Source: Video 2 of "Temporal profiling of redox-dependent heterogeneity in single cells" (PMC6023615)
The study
The authors use the redox-sensitive probe Grx1-roGFP2 with flow cytometry, cell sorting and microscopy to follow the oxidation state of individual budding yeast (Saccharomyces cerevisiae) as cultures age, and test deletion strains of selected genes.

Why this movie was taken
It is one of four matching movies (wild type and the pnc1, hsp30 and dhh1 knockouts) used to compare growth and appearance of the strains. This one is titled the pnc1 knockout; Pnc1 is a nicotinamidase. The caption body says "wild type cells", apparently copied from Video 1. The text says the deletion strains were grown to 48 h and monitored by confocal microscopy. Cells are on synthetic medium at 30°C, imaged every 5 min for 6 h. Single grey panel that looks like transmitted light; no fluorescence colour is visible, so the frames do not show the redox probe. No clock or scale bar is printed. The file has many repeated frames (about 74 distinct of 313).

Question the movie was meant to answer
How do cells of this strain grow, divide and look over six hours?

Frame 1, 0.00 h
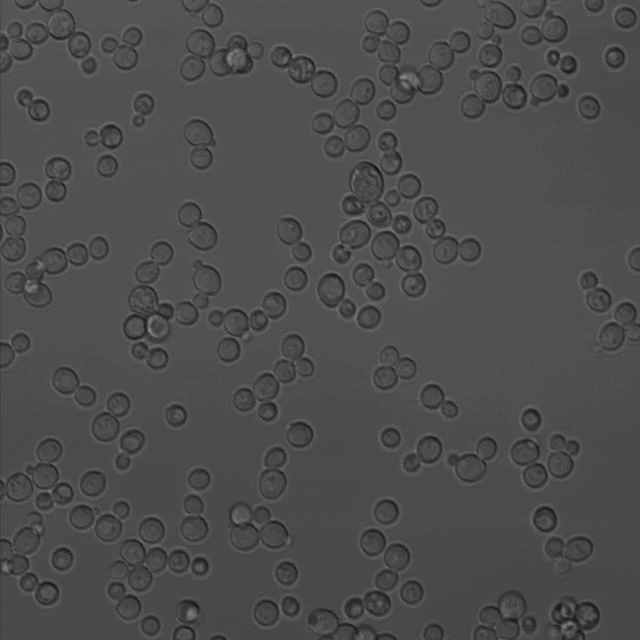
These are budding yeast, labelled as the pnc1 knockout although the caption body says wild type, so I take the strain from the title. Each cell grows inside a rigid wall and divides by sending polarised secretion to one site, where a bud swells, receives a nucleus and is cut off by a septum. The daughter starts smaller than its mother and usually must grow before it buds. Pnc1 normally converts nicotinamide to nicotinic acid, feeding NAD+ salvage and relieving inhibition of the deacetylase Sir2. The movie asks whether cells lacking it still grow and divide normally; glutathione redox state, which Grx1-roGFP2 reports, cannot be read in this transmitted-light view.

The population appears to be at mixed cell-cycle stages. Some mothers carry tiny buds, others are paired with nearly full-sized partners, and some cells are single, though a still frame cannot tell an attached bud from a separated daughter. Most cells are smooth, round to oval, and many show a rounded internal outline, probably the vacuole. One markedly enlarged cell in the central cluster has coarse, granular contents, perhaps from age or stress. Open space between the small clusters leaves room for growth, but whether the budded cells are cycling or paused after culture needs later frames.

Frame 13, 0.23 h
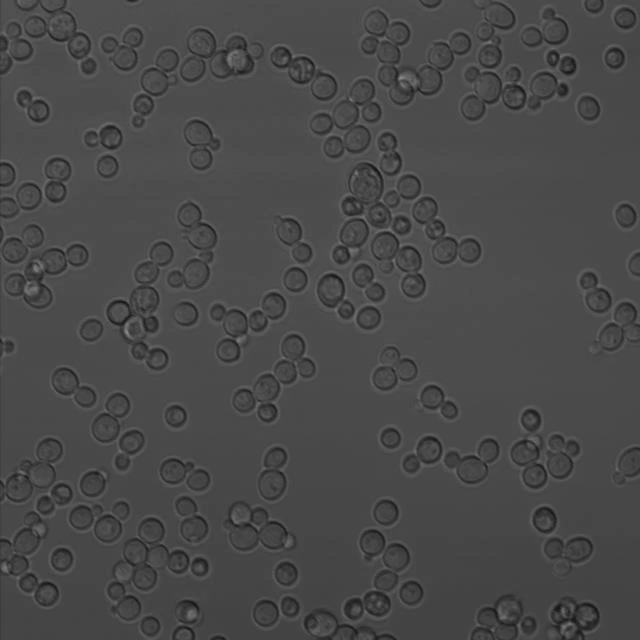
Many of these cells are actively cycling, so at least these budded cells were not paused after culture. Within about 14 minutes, a large mother in the upper part of the field enlarges a barely visible bud into a distinct small sphere, and several other mothers across the field enlarge theirs. A few cells, including one left of the central cluster, raise fresh bumps where none was obvious. Growth is concentrated in the buds while mothers barely change size, as expected if Cdc42 and actin cables direct secretory vesicles, carrying membrane and wall-building enzymes, to the bud. If the strain label is right, losing Pnc1 does not prevent bud emergence or early growth, though any delay needs the wild-type comparison.

Some full-sized cells appear or vanish between neighbouring frames, and a budded mother rotates beside its neighbours; these are loosely attached cells drifting, not births or deaths. The enlarged granular cell shows no clear new bud.

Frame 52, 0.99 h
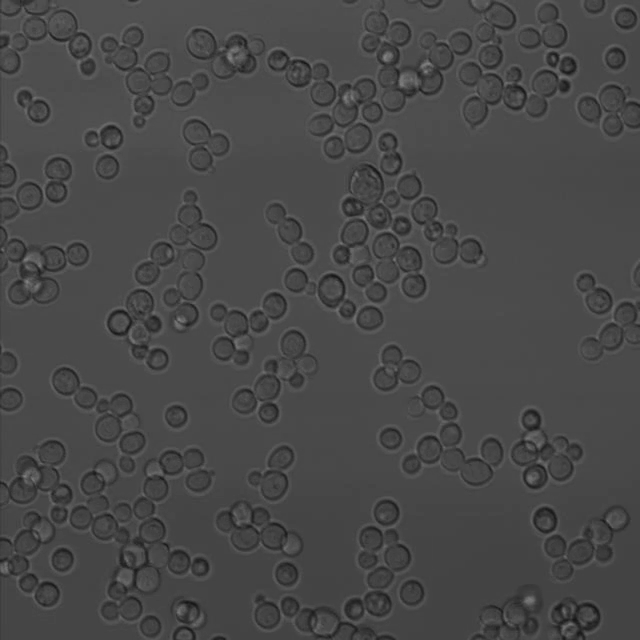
The proliferating cells carry their buds through most of the growth phase in about 45 minutes. The upper mother followed earlier swells its small bud to roughly the size of the neighbouring cell, and that neighbour raises a bud of its own by about 0.9 h. Other buds expand similarly while their mothers enlarge little. Such rounding is expected as growth spreads from the bud tip over its whole surface before mitosis, but nuclear division and septation cannot be seen here.

In a pair left of the central cluster, the larger cell's bump is already growing when the smaller cell raises its first clear bud at about 0.3 h. If they are mother and daughter, the order fits the daughter's longer G1, when it must grow enough to dilute or inactivate Whi5.

Not every cell is active: several budded pairs toward the upper left, the granular giant and some single cells barely change. These are perhaps quiescent, slow to recover from the aged culture, or dead. The extra cluster near the upper right edge drifted in.

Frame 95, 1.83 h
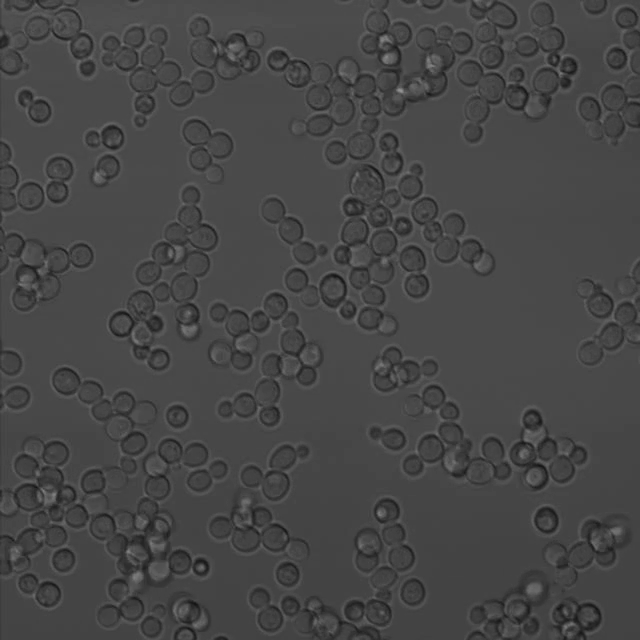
The dividing cells are still adding new buds, so the population is growing asynchronously. A barely visible bud in the lower-left group reaches about half its mother's width within 50 minutes. Lower in the field, one cell swells its existing bud while its unbudded partner raises its own by about 1.5 h. If that partner is an earlier daughter, it has probably reached the size needed to pass Start, when G1 cyclin-Cdk1 inactivates Whi5 and polarity is set up. A nearby single, smooth cell also buds by about 1.5 h, so at least some quiet cells were in a long G1 or slow to recover rather than arrested.

The granular giant and several dark-rimmed cells still show no clear budding. Pale, defocused cells increasingly overlie or adjoin the clusters, probably because some buds grow out of the focal plane, though drifting cells contribute. Cell counts would therefore understate growth, and any pnc1 effect still needs the wild-type rate.

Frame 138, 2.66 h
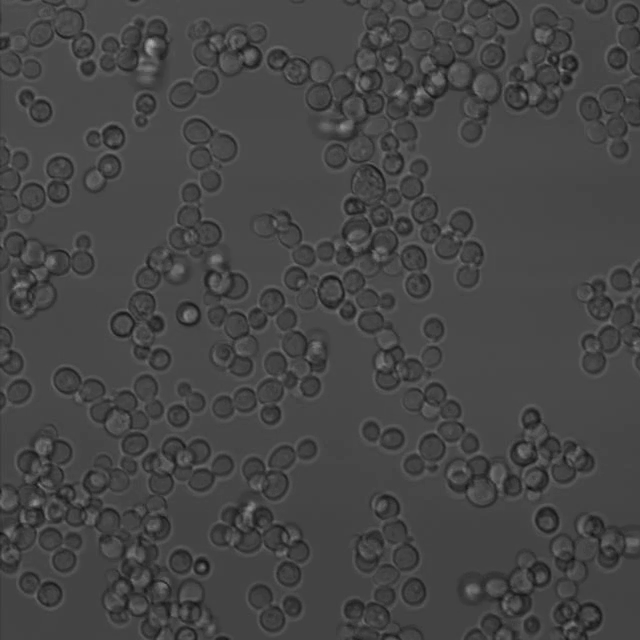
The population is splitting more clearly into cells that cycle and cells that stay quiet, and one cycling cell is probably starting a second bud. The cell beside the upper mother, whose first bud appeared by about 0.9 h and has since swollen almost to full size, shows a new speck close to the first neck from about 2.4 h. If both are hers, Start has fired again after roughly 1.5 h, next to the old site, as in the axial pattern of haploid yeast [PMC10617600]. Elsewhere, the bud of an oval mother low in the field is nearing the end of growth, and a smooth, unbudded cell in the lower-left group raises a bud by about 2.2 h and enlarges it steadily.

The quiet cells include the granular giant, several dark-rimmed singles and the unequal pairs toward the upper left, which have barely changed for more than two hours. A single cell right beside one of those pairs has meanwhile grown a bud out of the focal plane, so the medium there permits growth. In other work, quiescent yeast are denser with elaborate walls [PMC4528334], which could darken the rim, but focal height or death could too. If the strain label holds, losing Pnc1 leaves both states present in one medium.

Clusters thicken and overlap through growth and drifting arrivals, such as the small pair that appears suddenly beside a dark-rimmed single.

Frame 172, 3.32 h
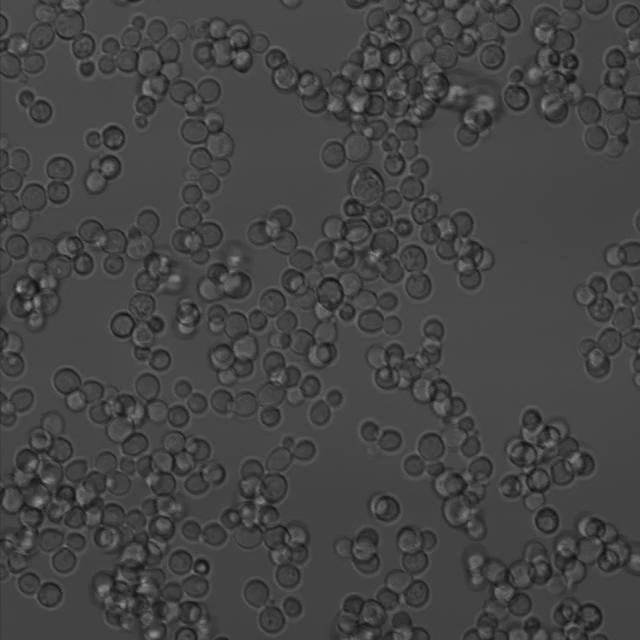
At least two cycling families are now well into another round of budding. The oval mother low in the field still lies beside its nearly full-sized first bud, but from about 2.9 h a second bud emerges from her end right next to the first neck, and by 3.32 h it is a little under half as wide as the first. That is about 1.4 h after her first bud appeared. Cytokinesis has probably occurred even though the cells still touch: a yeast normally rebuds only after mitotic exit resets Cdk1 and a new Start repolarises Cdc42. The neighbouring site fits the axial pattern typical of haploids.

In the upper group, the probable second bud seen as a speck at 2.66 h swells to a large sphere. The upper mother and her first daughter also gain a new bud at their junction, clear by about 2.7 h. The daughter of the rebudding cell appears to raise its first bud only at about 2.9 h, half an hour after its mother rebudded, as expected if daughters spend longer in G1 [PMC2756959].

A cell just right of and below the granular giant raises a tiny bump at about 2.8 h that persists. The giant and the unequal upper-left pairs remain unchanged, so quiescence or death explains them better than a short delay. Defocused cells settle into a rosette at upper left by about 3.1 h, and a chain arrives on the left near 3.3 h; both are influx. If the strain label holds, cells lacking Pnc1 can probably cycle repeatedly.

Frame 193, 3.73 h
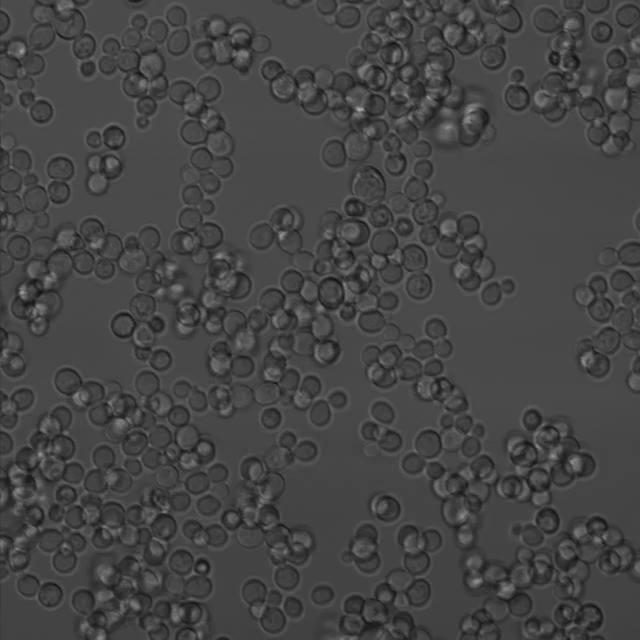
The repeat-cycling cell is now feeding its second bud. Next to the oval mother low in the field, the second bud grows over 25 minutes from a little under half to about two-thirds of the first bud's width, a clear sphere still seated beside the first neck. Because it emerged from the mother's own end, this steady gain supports my reading of a second Start, although no septum or lineage marker is visible. The mother's outline meanwhile blurs, probably because she is tilted by the crowd, and a small dark spot at the neck may be yet another young bud. The pale bump on the cell below and right of the granular giant enlarges modestly out of the focal plane, while a small bud in the chain left of the central cluster also expands. These differences fit cells at different points in bud growth.

Most of the larger rearrangement is not division. Lower-left cells shift and stacked cells spread out within minutes, far faster than walls can grow; yeast cannot crawl, so settling, flow or pushing by neighbours probably moves them. A budded pair right of the central cluster also arrives already formed. The giant and dark-rimmed singles remain unchanged, so the cycling and quiet fractions persist.

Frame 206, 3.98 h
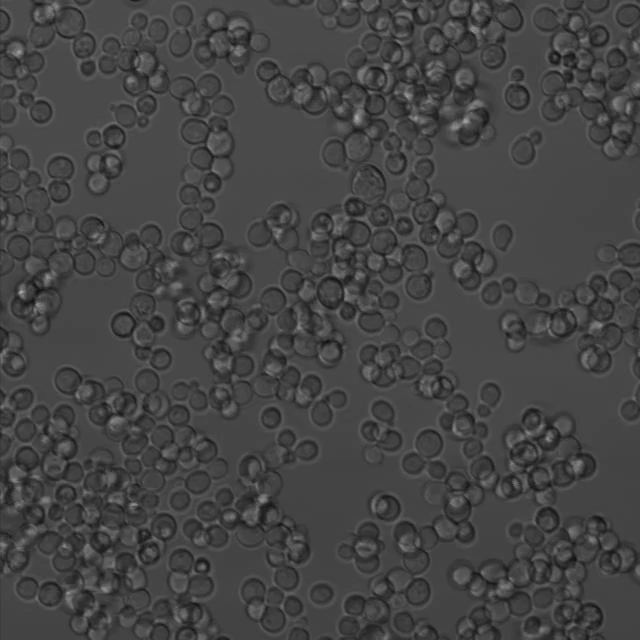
The cycling cells keep feeding their buds, while most of the crowding comes from cells settling in. A tiny bump between two cells at the upper edge of the lower-left group enlarges modestly over 15 minutes. Low in the field, small pale buds beside larger cells also become fuller spheres, as expected when secretion is directed to the bud, although tilting into focus may add to the apparent gain. No separation or septum can be identified in this interval.

A chain of cells reaches the right-hand clusters fully formed by 3.90 h, and two budded mothers appear in open space by 3.98 h. No wall could be built that fast, so these are arrivals, as is much of the new stacking in the lower left. One arriving single cell tapers to a point; this is perhaps an emerging bud, while a mating projection is less likely in a one-mating-type culture.

The granular giant and the unequal upper-left pairs still do not grow, which continues to favour arrest or death over slow cycling.

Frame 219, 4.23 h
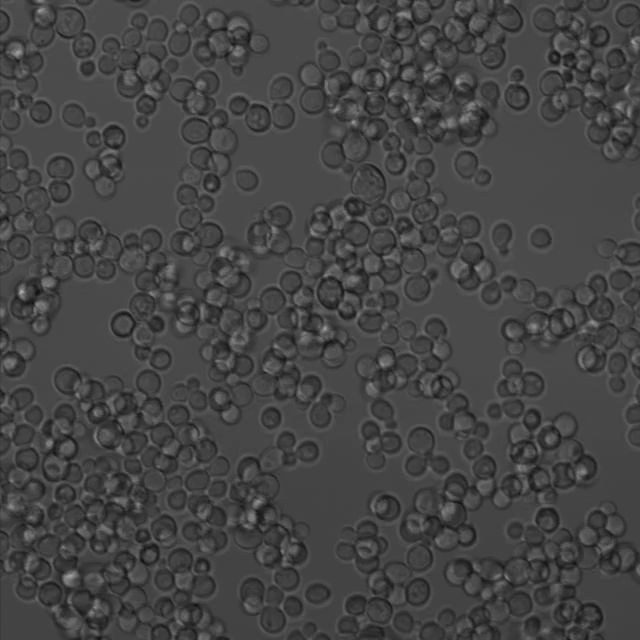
The tapered cell that arrived right of the central cluster now looks like a budding cell: its point has become a distinct small sphere joined at a narrow neck. That supports my bud reading and makes a mating projection unlikely, since a projection should extend as a broad cone rather than pinch off a ball. Septins probably form a ring at that neck while secretion enlarges the bud.

New cycles are probably starting around the giant too. The tiny bump on the cell just above and left of it nearly doubles in width within 15 minutes and stays at the same place, a steady gain that drift would not give. A textured cell farther below and right gains a small dark knob, faint at about 4.06 h and clear by 4.16 h, probably a new bud, though a particle could look similar.

The chain at the upper-central cluster rearranges abruptly between 4.16 and 4.23 h, and a budded mother drifts and turns in open space. These are displacements of already formed cells. The giant remains unchanged, still suggesting arrest or death.

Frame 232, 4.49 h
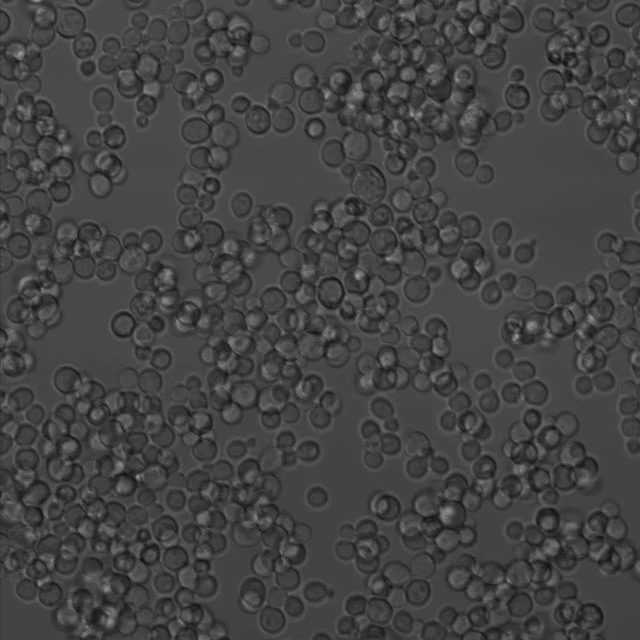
The cycling cells are still starting buds. Low in the field, an oval cell with no obvious bud at 4.23 h narrows at one end by about 4.4 h and carries a small knob there by 4.49 h. Such emergence at a pole is expected when Cdc42 and actin cables focus secretion on one small patch of softened wall. The formerly tapered cell right of the central cluster now has a clearer, rounder bud, while the neighbour that drifts toward it shows a tiny projection, either new growth or one brought into view as the cell turned. The knob on the textured cell below and right of the granular giant persists and looks fuller, favouring a bud over a particle.

Already formed cells account for most of the crowding: a group settles at the left edge by about 4.3 h, and lower-left cells slide over one another. The giant still does not change, so growth remains confined to part of this population.

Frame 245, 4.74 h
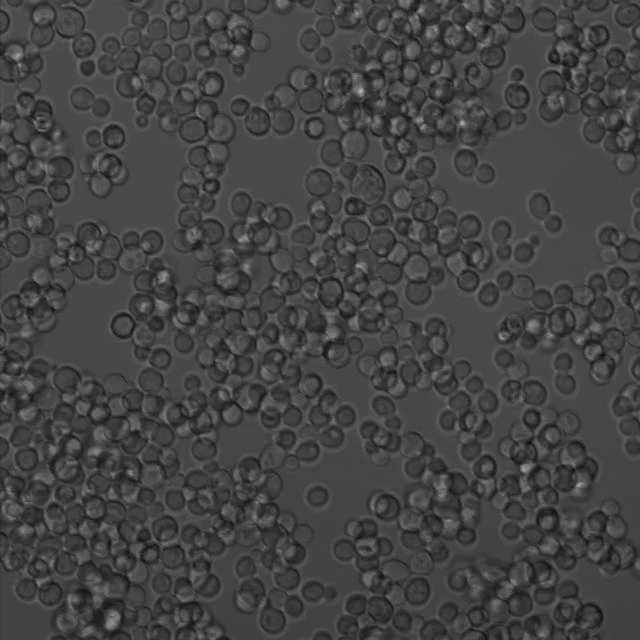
The clearest growth is in the oval cell low in the field that had just budded: over 15 minutes its knob becomes a rounder, larger sphere at the same pole, while the mother stays about the same size. The persistent site and lopsided gain strengthen the reading of polarised secretion into a new bud. The formerly tapered cell right of the central cluster also enlarges its bud, but only slightly.

An unequal pair toward the upper left swings round as a unit. The two cells are therefore still physically joined, through an open bud neck, an undigested septum or simple adhesion, which this view cannot distinguish. Other changes are arrivals: a large cell appears beside the granular giant, a budded pair enters open space on the right by 4.66 h, and cells pile up at the left edge. Smearing in a lower-right clump from 4.56 h marks cells moving during the scan.

The giant and the dark-rimmed single beside the open space on the left remain unchanged, still favouring arrest or death.

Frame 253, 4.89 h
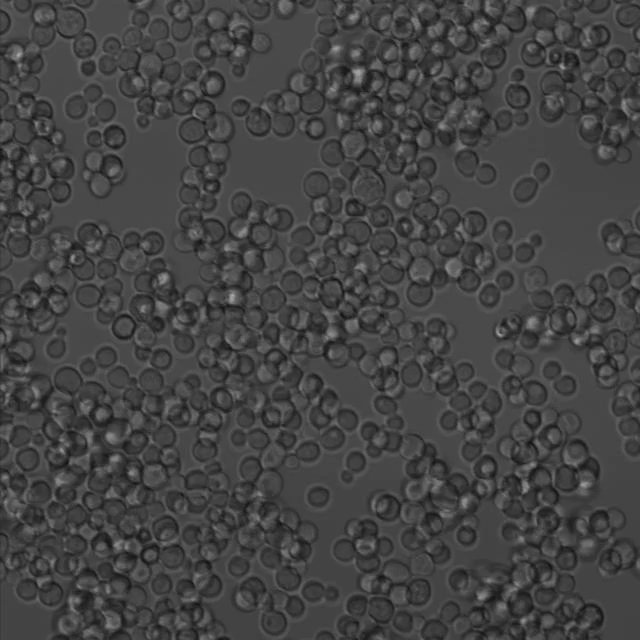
Established buds keep growing, but over these nine minutes displacement outpaces division. The oval cell low in the field holds its new bud at the same pole with little further gain, while the cell beside the formerly tapered one widens its own young bud noticeably. Such small gains fit the slow addition of membrane and wall at the bud, a process that takes tens of minutes.

An apparent budding to the left is therefore suspect. A single cell arriving in the open space at 4.82 h looks smooth, yet shows a small knob on a tapered neck by 4.89 h; this bud probably formed earlier and turned into view. Farther right, a round cell and its smaller partner arrive together, already paired at 4.82 h, so they are not a birth either.

A budded pair in the open space on the right swings round without coming apart, so some link still holds mother and bud. A third cell joins the upper-left pair fully formed. The granular giant does not bud, but at 4.82 h its outline shifts and its contents abruptly look smoother, just as neighbouring cells press against it. Tilting or a change in focal height is likelier than a sudden internal change, although an organelle rearrangement is possible. The dark-rimmed single remains unchanged.

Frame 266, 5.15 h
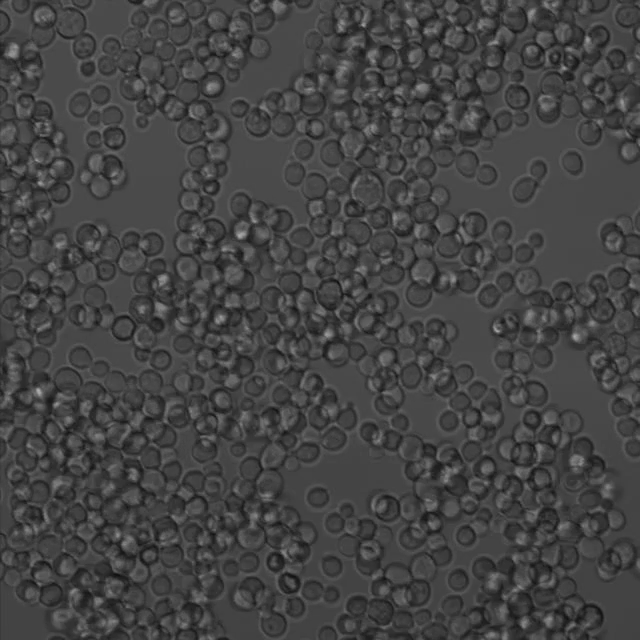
Slow bud growth continues beneath rapid mechanical rearrangement. Low in the field, the oval cell keeps its bud at the same pole and enlarges it slightly. The formerly tapered cell right of the central cluster retains its bud with little clear gain, whereas the cell beside it widens its younger bud by about a third. The older bud is therefore probably past its fast growth phase while the younger one is still in it.

In the open space on the left, the larger cell and its small partner swing through several orientations without separating. This favours a joined mother and daughter over two cells that met by chance, although adhesion remains possible. The knobbed cell beside them also turns; its knob changes side and is then lost from view, supporting my reading that rotation, not sudden budding, revealed it.

Lower-left cells reshuffle and overlap, while a dark-rimmed cell arrives fully formed near the oval mother by 5.01 h. Crowding therefore cannot measure division. The granular giant and the original dark-rimmed single still show no growth, consistent with lasting arrest or death.

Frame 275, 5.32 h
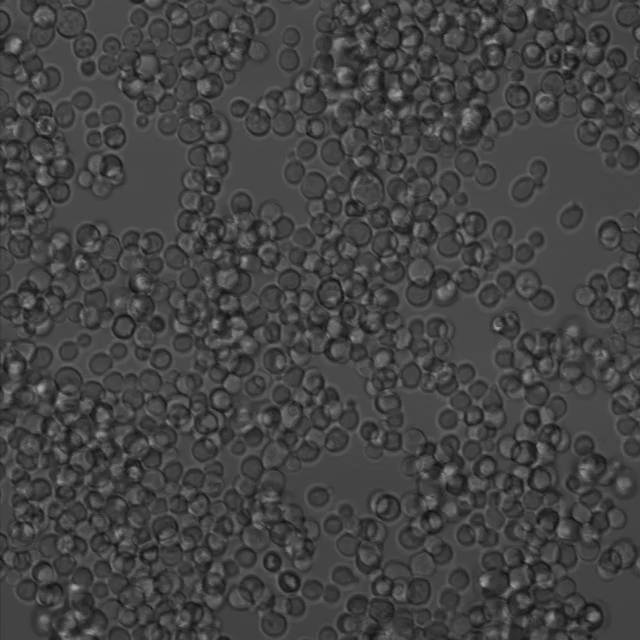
Some cells are still starting buds late in the movie. A smooth single cell in the lower central open space keeps its place and carries a tiny bump at the same point on its wall through 5.22 and 5.32 h, growing as it does so. Because the cell neither drifts nor turns, this is bud emergence rather than a bud rotating into view. In the right-hand open space, a dark speck beside the neck of the joined pair becomes a distinct knob by 5.22 h and is about 40% of the upper partner's width by 5.32 h. It is probably a second bud next to the first neck, fitting the axial pattern. A single cell nearby moves between exposures and shows a small point on different sides, which fits a bud carried round as the cell turns but is not yet certain.

A two-celled unit arrives in the upper gap by 5.24 h and swings round without separating, so its cells remain linked. Right of the central cluster, a chain shifts bodily and a full-sized cell joins the textured cell there; these are displacements, not births. The granular giant and dark-rimmed single again show no growth.

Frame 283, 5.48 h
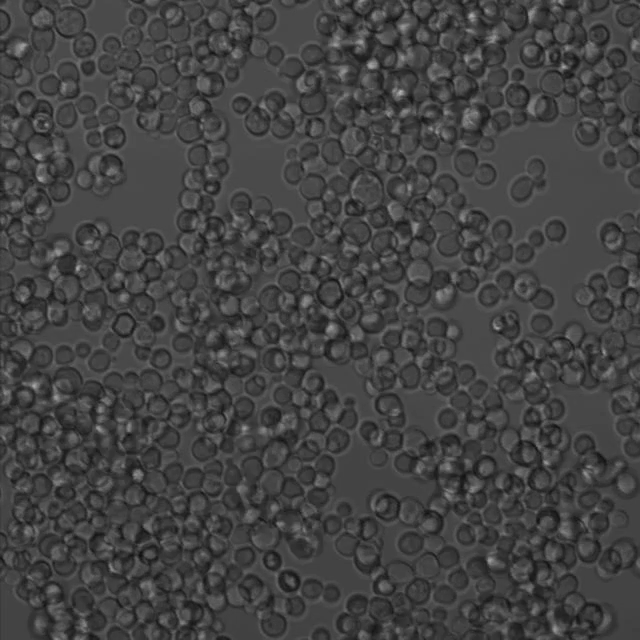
The joined pair in the right-hand open space is building another bud: the dark knob beside its neck grows from about 40% to just over half of the upper partner's width in ten minutes, without moving. Such steady growth rules out a stray particle. If it belongs to the larger cell, as its position suggests, Start has fired again next to the previous division site, as in axial budding, while the first daughter is still attached.

The bump on the smooth lower-central cell also persists at the same place, although arriving cells partly overlie its mother, so this too is a real bud. The neighbouring single cell in the right-hand space drifts farther and no longer shows a clear point, so rotation could explain it.

Fully formed cells make the larger changes. The upper-gap pair moves into a chain, a single cell appears in open space right of the central cluster, and lower-left cells reshuffle. The small pair in the left-hand open space turns without parting, so its link holds. The granular giant and dark-rimmed single still do not bud.

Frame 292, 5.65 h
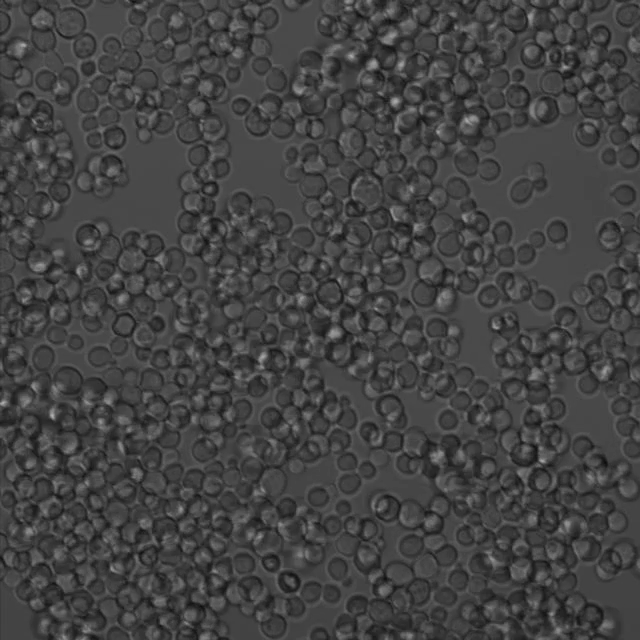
The joined pair in the right-hand open space keeps feeding its new bud. It holds its place beside the neck and gains slightly, while the upper partner fades, most likely tilting out of focus and perhaps lifted as the bud fills the space beside it. A gain this small over ten minutes fits slow wall and membrane delivery.

The point on the drifting single nearby shows again, first on one side and then underneath, so it is probably a small bud carried round as the cell turns. A single cell that arrives at the right edge also has a pointed tip that changes side, another likely young bud. The smooth lower-central cell keeps its bud at the same point, now a pale, distinct sphere.

In the central gap, cells come loose from the neighbouring cluster's edge and spread out within minutes. At least these were held only by weak contacts, although the release is not evidence of fresh septum digestion. The upper-central chain is displaced as well. The granular giant and dark-rimmed single remain without buds.

